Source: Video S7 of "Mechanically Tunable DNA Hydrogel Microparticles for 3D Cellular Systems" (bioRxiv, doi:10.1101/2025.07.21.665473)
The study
The authors make cell-sized gel beads entirely from DNA (DNA hydrogel microparticles, DNA-HMPs) by linking star-shaped DNA building blocks inside water-in-oil droplets. They vary the number and length of the arms of the stars, measure the beads' mechanical properties, and place beads inside 3D cell cultures.

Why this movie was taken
It is one of four time-lapses, one per DNA design; this one is the 3-arm design. Beads carrying the cell-binding peptide c[RGD] were co-cultured with mouse liver fibroblasts in hanging drops to form spheroids, which were then embedded in alginate and imaged live. Yellow: td-Tomato expressed by the fibroblasts. Cyan: ATTO-390-labelled DNA, marking the bead material. Single panel, confocal overlay; the matching figure uses z-slices through the bead's equator, chosen at each time point. A clock is printed in the frames, from 0.0 to 13.5 h; 28 frames, so about 30 min apart. Scale bar 20 µm.

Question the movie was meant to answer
What happens over time to a 3-arm DNA bead, and to the cells around it, inside a fibroblast spheroid?

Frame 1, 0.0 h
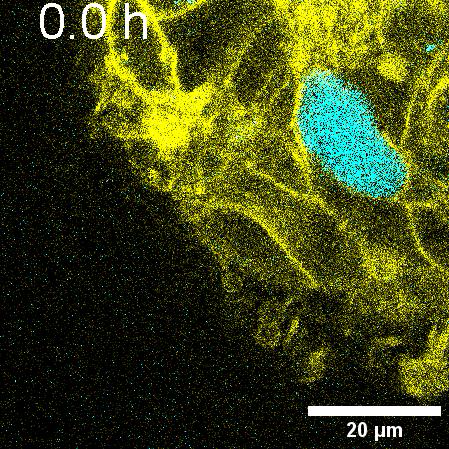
The system is a fibroblast spheroid with a cell-sized, soft foreign body built into it: a gel bead of three-armed DNA stars. Fibroblasts normally grip their surroundings through integrins, pull on them with actomyosin and pack against one another. The c[RGD] peptide gives integrins a handle on the bead, so it can act as a passive force probe whose deformation reflects the balance between cell-generated stress and gel stiffness. DNA is also degradable by nucleases, and fragments could be taken up, so the movie asks whether the cells squeeze, remodel or consume the bead.

At the start the bead is already under load, or has already yielded. Droplet-made beads should be round, yet this one is about 22 µm long and 10 µm wide, with a slight concavity on one flank. Fibroblasts press closely around it, their td-Tomato outlining its surface, and it lies a cell layer or two inside the spheroid's free edge. The td-Tomato is strongest along cell borders, suggesting a membrane-enriched reporter. The bead's ATTO-390 signal is dense and its boundary intact, but small DNA specks lie among nearby cells, perhaps shed or internalized fragments, or slices of other beads. One frame cannot separate active squeezing from a shape set during spheroid compaction.

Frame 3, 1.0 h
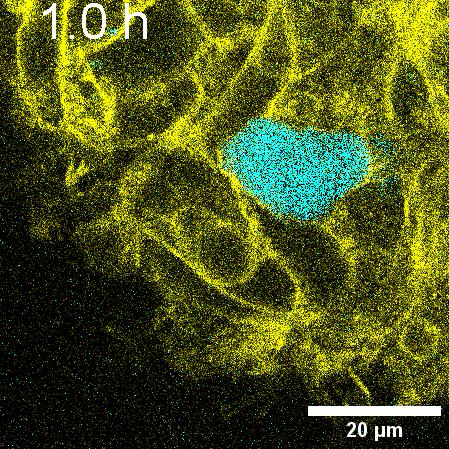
The bead is deforming along with the fibroblasts and filling the space between them, as a very soft or slowly flowing gel would. At 0.5 h it is still a tilted, elongated body. By 1.0 h it is a broad, many-sided shape, roughly 23 by 15 µm, with a concave face. Some of its corners point into junctions between cells outlined by td-Tomato, suggesting that neighbours press on its faces while it yields into the gaps. Integrin-linked pulling through c[RGD] could add to this, but the two forces cannot be separated here.

A separate, fainter DNA patch appeared beside the bead at 0.5 h. By 1.0 h the bead reaches toward that side, with weak DNA signal beyond a td-Tomato border. The patch may be an out-of-plane lobe, a neighbouring bead or a fragment. Because the slice is re-chosen each time, the larger profile does not demonstrate swelling, and part of the shape change and cell rearrangement may reflect a different depth. The dense ATTO-390 signal gives no sign of bulk degradation.

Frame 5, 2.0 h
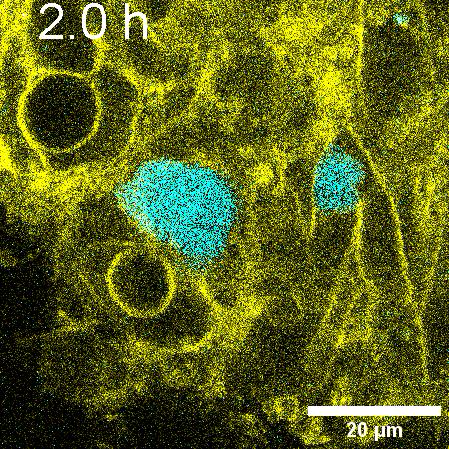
The fibroblasts are now holding two separate DNA bodies, and the tissue between them is shifting. The main bead draws its profile in, from about 23 by 15 µm to a blunt wedge about 18 µm long and 13 µm across. It loses its concave face and stays flattened against a neighbouring cell, so the gel still conforms to its surroundings. By 1.5 h the fainter patch is a distinct body, 7–10 µm across, wedged between elongated cells. The gap between the two then widens from about 5 to 12 µm, with td-Tomato-positive cell material between them. The second body shifts about 7 µm, much as the surrounding cell outlines do, while the bead shifts about 10 µm, so the bead moves relative to the tissue. Fibroblasts may crawl or pull between the two, although a new slice through a tilted bead could contribute.

This weakens the attached-lobe reading, though a link out of plane remains possible. No neck was seen breaking, and another 3-arm spheroid from this study contains many separate DNA bodies of irregular size, so a neighbouring bead is the simpler reading than a torn-off piece. Some cells contain round, td-Tomato-rimmed compartments of 10–12 µm, either nuclei or large vacuoles. The one nearest the spheroid surface is almost as dark as the medium outside, which favours a fluid-filled vacuole. They lack clear DNA label, so they do not show bead uptake.

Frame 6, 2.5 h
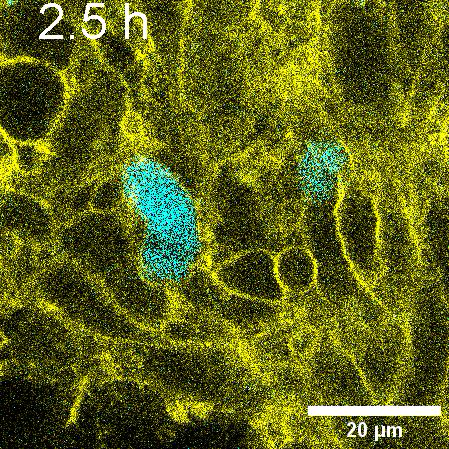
The fibroblasts now hold the main bead as a narrow, bent body, so the soft gel is still conforming to whatever packs around it. Its profile goes from a wedge about 18 by 13 µm to a bean about 19–20 µm long and 9 µm wide. A shallow waist faces the neighbouring cells on its outer flank, which suggests uneven pressure from those cells, with possible pulling through c[RGD].

The lower lobe carries weaker ATTO-390 signal, probably because it slants out of the plane, though looser gel is possible. The cross-section falls by about a third, which need not mean lost DNA, since squeezed gel can bulge above or below. The surrounding cell outlines have also largely changed, and tissue fills much of the former free edge, so a different depth probably contributes and the narrowing cannot be read as squeezing alone.

The second body is fainter but persists beside an elongated cell. The two centres move only from about 24 to 25 µm apart while the gap between the bodies grows from about 12 to 16 µm. The wider gap therefore comes mainly from the bead's narrower profile, not further separation.

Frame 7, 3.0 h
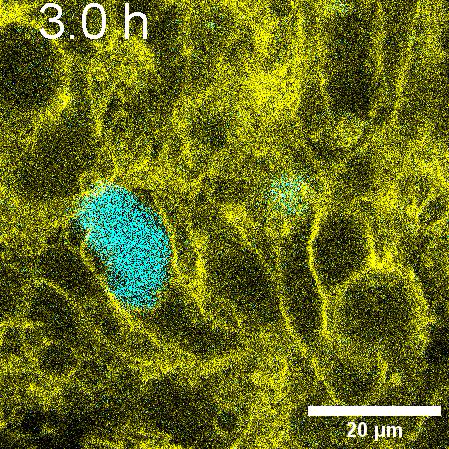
The fibroblasts keep the bead enclosed while it partly rounds out of its bent shape. The gel widens from 8–9 to about 11 µm at nearly the same length, about 21 µm, and the waist shrinks to a small notch. Local squeezing may have eased as neighbours rearranged, letting the soft network relax or flow back, but a slice nearer the equator would look similar. The lower lobe is again almost as bright in ATTO-390 as the rest, which favours the slanted-slice explanation over looser gel there.

Td-Tomato-lined cell borders follow both flanks, with thin dark slivers between border and gel, so contact may be incomplete; these could also be thin cytoplasm.

Both DNA bodies move together by 6–7 µm, their centres still about 25 µm apart, and the nearby elongated cell borders shift similarly. This is spheroid drift, not fibroblasts transporting the bead. The second body shrinks to 5–6 µm and dims, probably as it leaves the plane, though breakdown is not excluded.

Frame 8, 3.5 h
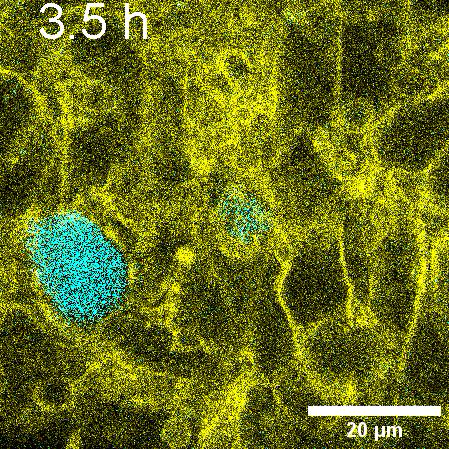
The bead continues to recover towards a compact oval, as expected if the squeezing by neighbouring fibroblasts has become weaker or more even. Its profile shortens from about 21 to 17–18 µm and widens from 11 to about 13 µm, and the last notch fills in. The profile area stays about the same, which fits DNA being redistributed rather than lost, though a change of depth could still contribute. Elastic recoil of the network could drive this; so could surface tension if the three-arm gel flows by breaking and remaking its links. Rounding alone cannot tell these apart.

Fibroblasts still line the bead closely on both flanks, their td-Tomato borders following its new outline, and its ATTO-390 signal stays dense. The second body is still faint but has grown back to 7–8 µm, so its earlier shrinkage was probably a focus effect rather than breakdown. Both bodies and nearby cell borders move together by 7–8 µm, with the bodies still about 26 µm apart, so this is again mainly spheroid drift.

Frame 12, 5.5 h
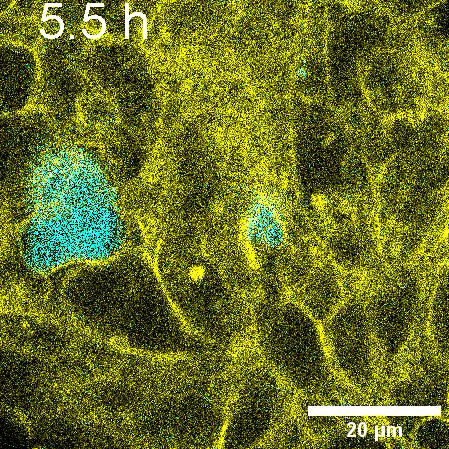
The bead's recovery does not last: it stays a compact oval, about 14 by 17–18 µm, through 4.5 h, then fibroblasts mould it again. By 5.0 h it has a corner and a hollowed flank, where a small td-Tomato-rimmed compartment abuts it. By 5.5 h that end is a broad concave face, closely followed by the border of a large neighbouring cell, and the profile is about 15 by 19–20 µm. The cell probably pushes into the gel while the flanking corners bulge or are held through c[RGD]. So the bead yields within an hour, but shape alone still cannot separate elastic from flowing gel.

The far end now mixes weaker ATTO-390 with td-Tomato, probably a slanted edge overlapped by cell, though cell protrusions into the gel are possible. The second body fades and returns, which argues against steady breakdown. Its centre distance rises from about 24 to 29 µm after 4.5 h, so local rearrangement or changing depth now adds to spheroid drift.

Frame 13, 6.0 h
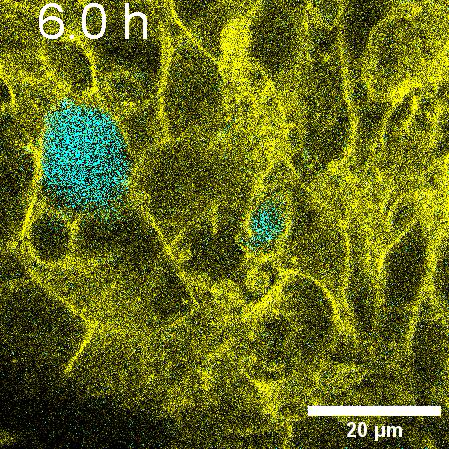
The bead now appears as a compact, blunt dome without its concave face, but this probably owes more to the level being viewed than to a release of pressure. Its profile falls from about 15 by 19–20 µm to 13 by 17–18 µm. Where the large neighbouring cell had indented it, two dark compartments split by a td-Tomato border now abut a blurred gel edge. Cell outlines throughout have changed and sharpened, and a small td-Tomato-bright dot that marked the same tissue at 5.0 and 5.5 h is gone. The neighbour's push may have eased or spread over several cells, but the dent could equally persist above or below this level.

The far end now has dense ATTO-390 signal with little td-Tomato, favouring a slanted, overlapped edge over cell protrusions into the gel. Td-Tomato borders line both flanks and continue beyond the bead, so fibroblasts probably hold it like a sling.

The main bead shifts about 8 µm and the tissue outlines about 5 µm, while the second body barely moves, their centres still about 29 µm apart. A new level through a tilted arrangement explains this more simply than local rotation or shear. The second body sits within a td-Tomato-lined pocket, either a gap between cells or a site of uptake.

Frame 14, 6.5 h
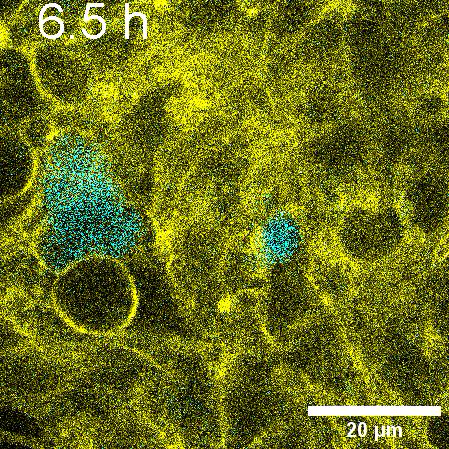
The bead again shows a concave base, this time around a round, td-Tomato-rimmed compartment about 12 µm across, so the earlier dent from this side probably never relaxed. The bead returns about 7 µm towards its 5.5 h position, the td-Tomato-bright dot seen at 5.0 and 5.5 h is back, and the cell outlines resemble 5.5 h rather than 6.0 h. The view has most likely returned to near the earlier level, and the dome at 6.0 h was another cut through the same indented bead.

Here the gel is a tapered body, about 19–20 µm long and up to 14 µm wide, whose basal corners straddle the compartment. The compartment stays nearly circular while the gel takes its curve, so the gel may be the softer partner. The compartment could be a rounded cell, a large bleb or vacuole, or a nucleus. ATTO-390 is distinctly weaker across the whole bead than at 6.0 h, and its tapered end mixes with td-Tomato, as expected for a cut away from the equator rather than sudden DNA loss or ingrowth of cells.

The second body is about 6 by 8 µm and slightly brighter, which further opposes steady breakdown. Its td-Tomato pocket no longer forms a clear ring, so uptake remains unsupported.

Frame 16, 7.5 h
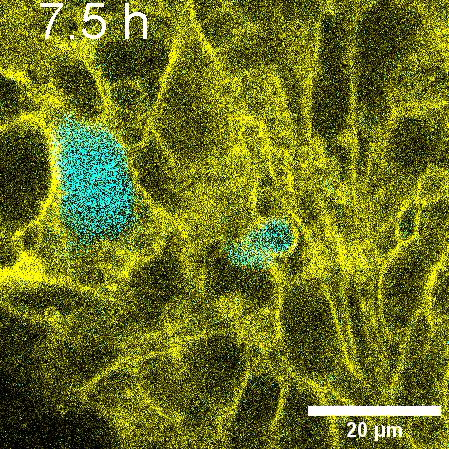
The bead again shows a blunt, convex base, but this need not mean that the gel has sprung back. At 7.0 h the bead sits where it was at 6.0 h, and the cell outlines match 6.0 h and not 6.5 h, so the view has probably switched level once more. The compartment that lay under the base appears as an oval about 12 by 9 µm at 7.0 h and is replaced by td-Tomato-rich cell material by 7.5 h. It may be shrinking, or simply leaving the slice. Between 7.0 and 7.5 h the outlines agree well, and over that half hour the bead keeps its width of about 11–12 µm and lengthens slightly, to about 19 µm. What the movie supports is therefore a bead with different curvature at different depths, moulded by several neighbours.

A large neighbouring cell presses tightly along one flank, keeping that side nearly straight.

The second body lengthens from 6–8 to about 11 µm, its dense end cupped by a td-Tomato border and a fainter tail trailing outside. Cells may be squeezing or partly engulfing it, but a tilted slice could look similar. The main bead keeps a clear boundary, but its ATTO-390 signal is about a third weaker than at the start; bleaching, greater depth or slow DNA loss could each account for that.

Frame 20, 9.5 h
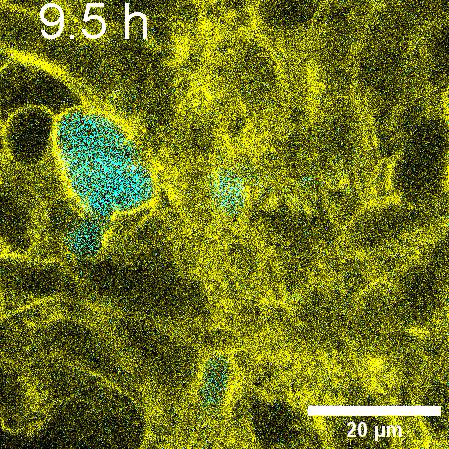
The fibroblasts now wrap the bead almost completely, and a separate-looking lobe of gel appears at an opening in the wrapping. Around 8.0–8.5 h the bead spreads into a broad wedge whose base follows a td-Tomato border. By 9.0 h it is compact again, and bright td-Tomato borders cover about nine-tenths of its outline, up from about two-thirds at 8.0–8.5 h. The cells have probably spread over the gel surface, as c[RGD] would encourage, though a level with sharper membranes could exaggerate this.

By 9.5 h the bead is an oval of about 18 by 11 µm with a weaker 5 by 7 µm lobe joined by a neck roughly 3 µm wide. A td-Tomato border cuts in at the neck, so cells may be squeezing soft gel between them, or pinching and pulling it. The surrounding cells match 9.0 h fairly well, when no lobe was visible, so it is unlikely to come only from a large jump in depth. Yet the main profile does not shrink as the lobe appears, so outflow is not shown; an existing lobe or abutting bead could have entered the slice. Severing is not shown.

The second body fades to about 5 µm, and the centre distance drops from 27 to about 19–20 µm. A third DNA patch appears deeper among the cells from 8.5 h. Changing depth probably contributes to both; fragmentation or local breakdown remains possible.

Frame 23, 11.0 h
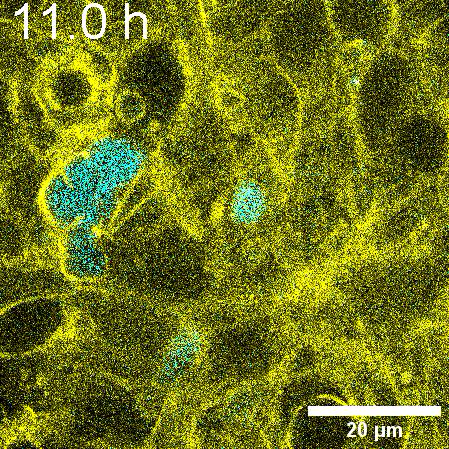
The fibroblasts keep wrapping the gel and now seem to cut into it, so the bead changes from a smooth oval to a lobed body. It shortens to about 14 by 11 µm at 10.0 h and narrows to 15 by 9 µm at 10.5 h, its profile area falling by about a quarter from 9.5 h. By 11.0 h it is about 17 by 10 µm, its long axis is reoriented, and td-Tomato-lined clefts notch it. Neighbouring cells stay recognizable from frame to frame, so a jump in depth alone is a less likely cause than before, though the bead may be turning. Cells probably press membrane folds or protrusions into soft gel, perhaps anchored through c[RGD].

From 10.5 h two thin, straight td-Tomato strands run about 10 µm from the bead, beside its junction with the lobe, to a td-Tomato-rich neighbouring cell. They could be taut processes pulling on the bead, or two membranes bounding a narrow cell seen edge-on.

The weaker lobe persists, so it was not a one-frame feature. A td-Tomato border separates it at 10.0 h, is fainter at 10.5 h and is interrupted at 11.0 h, where a narrow contact seems to remain. One bright sheath runs along both, suggesting a shared pocket. Partial pinching fits, as does a neighbouring bead; severing and uptake remain unproven.

The second body regains dense ATTO-390 signal, so its earlier fading was probably focus rather than breakdown. The third patch fades and returns too.

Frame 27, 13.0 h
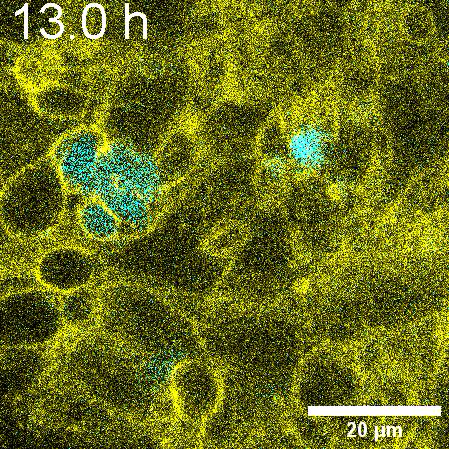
The fibroblasts now seem to be dividing the bead into rounded lobes. Lobing has persisted since 9.5 h even as its pattern changes, while the surrounding cells stay recognizable and nearly in place, so this is probably real remodelling and not only a changing slice. At 11.5 h a constriction sets off a 6 µm knob, and by 12.0 h knob, main mass and weaker lobe form a chain. The two thin td-Tomato strands still reach from the bead to the neighbouring cell through 12.0 h, then are no longer clear. The fastest rearrangement follows: by 12.5 h a td-Tomato-rich wedge enters the gel, and by 13.0 h another cleft notches the opposite end. Cells probably push or fold membrane into soft gel, perhaps gripping c[RGD] and pulling through processes.

A round, roughly 5 µm lobe, probably the earlier weaker one, now lies behind a continuous td-Tomato border. This strengthens the case for pinching off, perhaps as a step towards uptake, but an out-of-plane bridge or neighbouring bead is still possible.

ATTO-390 is weaker in the main mass than at 12.0 h; bleaching, thinner gel, loosening or depth could contribute. The compact second body has faded to a weak patch beside a new, brighter body about 7 µm from its 12.5 h position. A faint signal already lay near that new place at 12.5 h, so another bead or fragment has probably come into view, rather than the second body moving or brightening.

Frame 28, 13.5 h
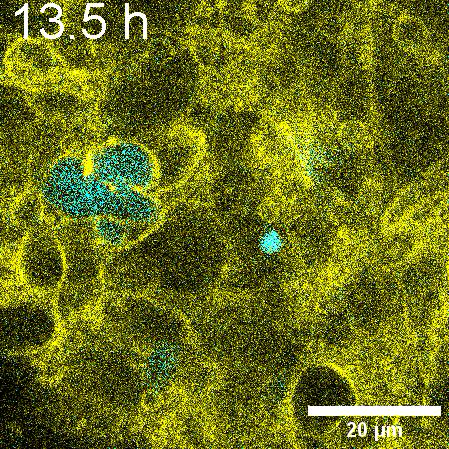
The fibroblasts now seem close to partitioning the bead. A rounded lobe about 9 by 7 µm is bordered by td-Tomato around most of its outer edge. A td-Tomato-rich wedge, about 3 µm long, projects between this lobe and its neighbour, while a thin, broken td-Tomato line enters from the opposite flank. Gel still joins the lobes between their tips. Membrane folds or protrusions are probably pressing into soft gel from both sides, perhaps gripping c[RGD]; a changed slice could exaggerate this.

The small lobe, now about 4 µm and weaker in ATTO-390, abuts the main mass with a less distinct border, so my case for its pinching off weakens.

A compact 3 µm DNA body appears about 15 µm from the former bright one, where a faint patch remains, so these may be different bodies rather than one moving. By the last frame the bead is strongly remodelled, but complete severing, uptake and bulk digestion remain unproven.

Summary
Fibroblasts packed in a spheroid press on one another and can grip the bead through integrins bound to c[RGD], so a soft DNA gel should take the shape of whatever pushes on it. The bead is already elongated at 0.0 h. Until about 8 h its outline keeps changing: it is bent at 2.5 h, oval by 3.5 h, hollowed by a large neighbour at 5.0–5.5 h, dome-like at 6.0 and 7.0 h, and curved around a round compartment at 6.5 h. The 6.0–7.0 h alternation is mostly a change of level, because the tissue at 6.5 h resembles 5.5 h while 7.0 h resembles 6.0 h; it does not show the gel springing back. From 9.0 h td-Tomato borders wrap about nine-tenths of the bead. A weaker lobe appears at 9.5 h, clefts notch the gel by 11.0 h, and thin strands link the bead to a neighbouring cell from 10.5 to 12.0 h. By 13.5 h a wedge and a broken line of td-Tomato partly divide it into lobes. Cells probably fold or push membrane into yielding gel. In this later part the surrounding cells match well between frames, so depth is a weaker explanation than earlier.

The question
Partly answered. The 3-arm bead does not stay a smooth, compact body: fibroblasts remain close around it, hollow it (5.0–5.5 h), wrap it (9.0–9.5 h), and leave it lobed and cleft (9.5, 11.0, 12.5–13.5 h). The persistence of lobing among recognizable cells is the strongest evidence for real remodelling. The companion movies of the other designs show no such lobing: the 6-arm bead stays nearly round, the 6-arm flexible bead goes from round to an oval (length to width about 1.4), and the smaller 4-arm bead is a mild oval. That fits the 3-arm gel being the most deformable, but it is one bead per design, with different sizes and resolution. The movie does not show complete severing or uptake, cannot exclude partial digestion, and cannot separate pushing from c[RGD]-linked pulling. In a photobleaching movie of a free 3-arm bead (a short-arm version), the bleached spot does not refill within about 95 s, so the material is a gel; slow flow over hours remains possible.

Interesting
1. Wrapping at 9.0 h precedes lasting lobes and clefts. Cells may have built adhesions or protrusions on the gel, the strands may pull on it, or the network may have weakened. I am moderately confident in the order, less in its cause; earlier recovery from dents is uncertain because levels changed. Full z-stacks with an actin reporter, myosin inhibition and beads without c[RGD] would test it.

2. Round, td-Tomato-rimmed compartments abut the bead, and one lies in its concave base at 6.5 h. They could be blebs or vacuoles that indent the gel, or simply nuclei or rounded cells; one near the spheroid surface at 2.0 h is nearly as dark as the medium, like a fluid-filled vacuole. Confidence is low. Nuclear and fluid-phase dyes with faster volume imaging would distinguish them.

3. The bead's ATTO-390 signal declines across the whole movie, to about half per area by 13.5 h, and its late profile is smaller. Bleaching, greater depth, loosening or nuclease attack are possible. In other systems DNA microbeads stayed stable in medaka organoids but were broken down within 6–9 h in the embryo's retina, probably by extracellular DNase (PMC11638066). The bright compact bodies at 13.0 and 13.5 h lie in different places and are probably different beads or fragments coming into view, so they cannot serve as a bleaching control. Confidence in degradation is low. Whole-volume intensity, cell-free bleaching controls, nuclease inhibition and a lysosome marker would help.

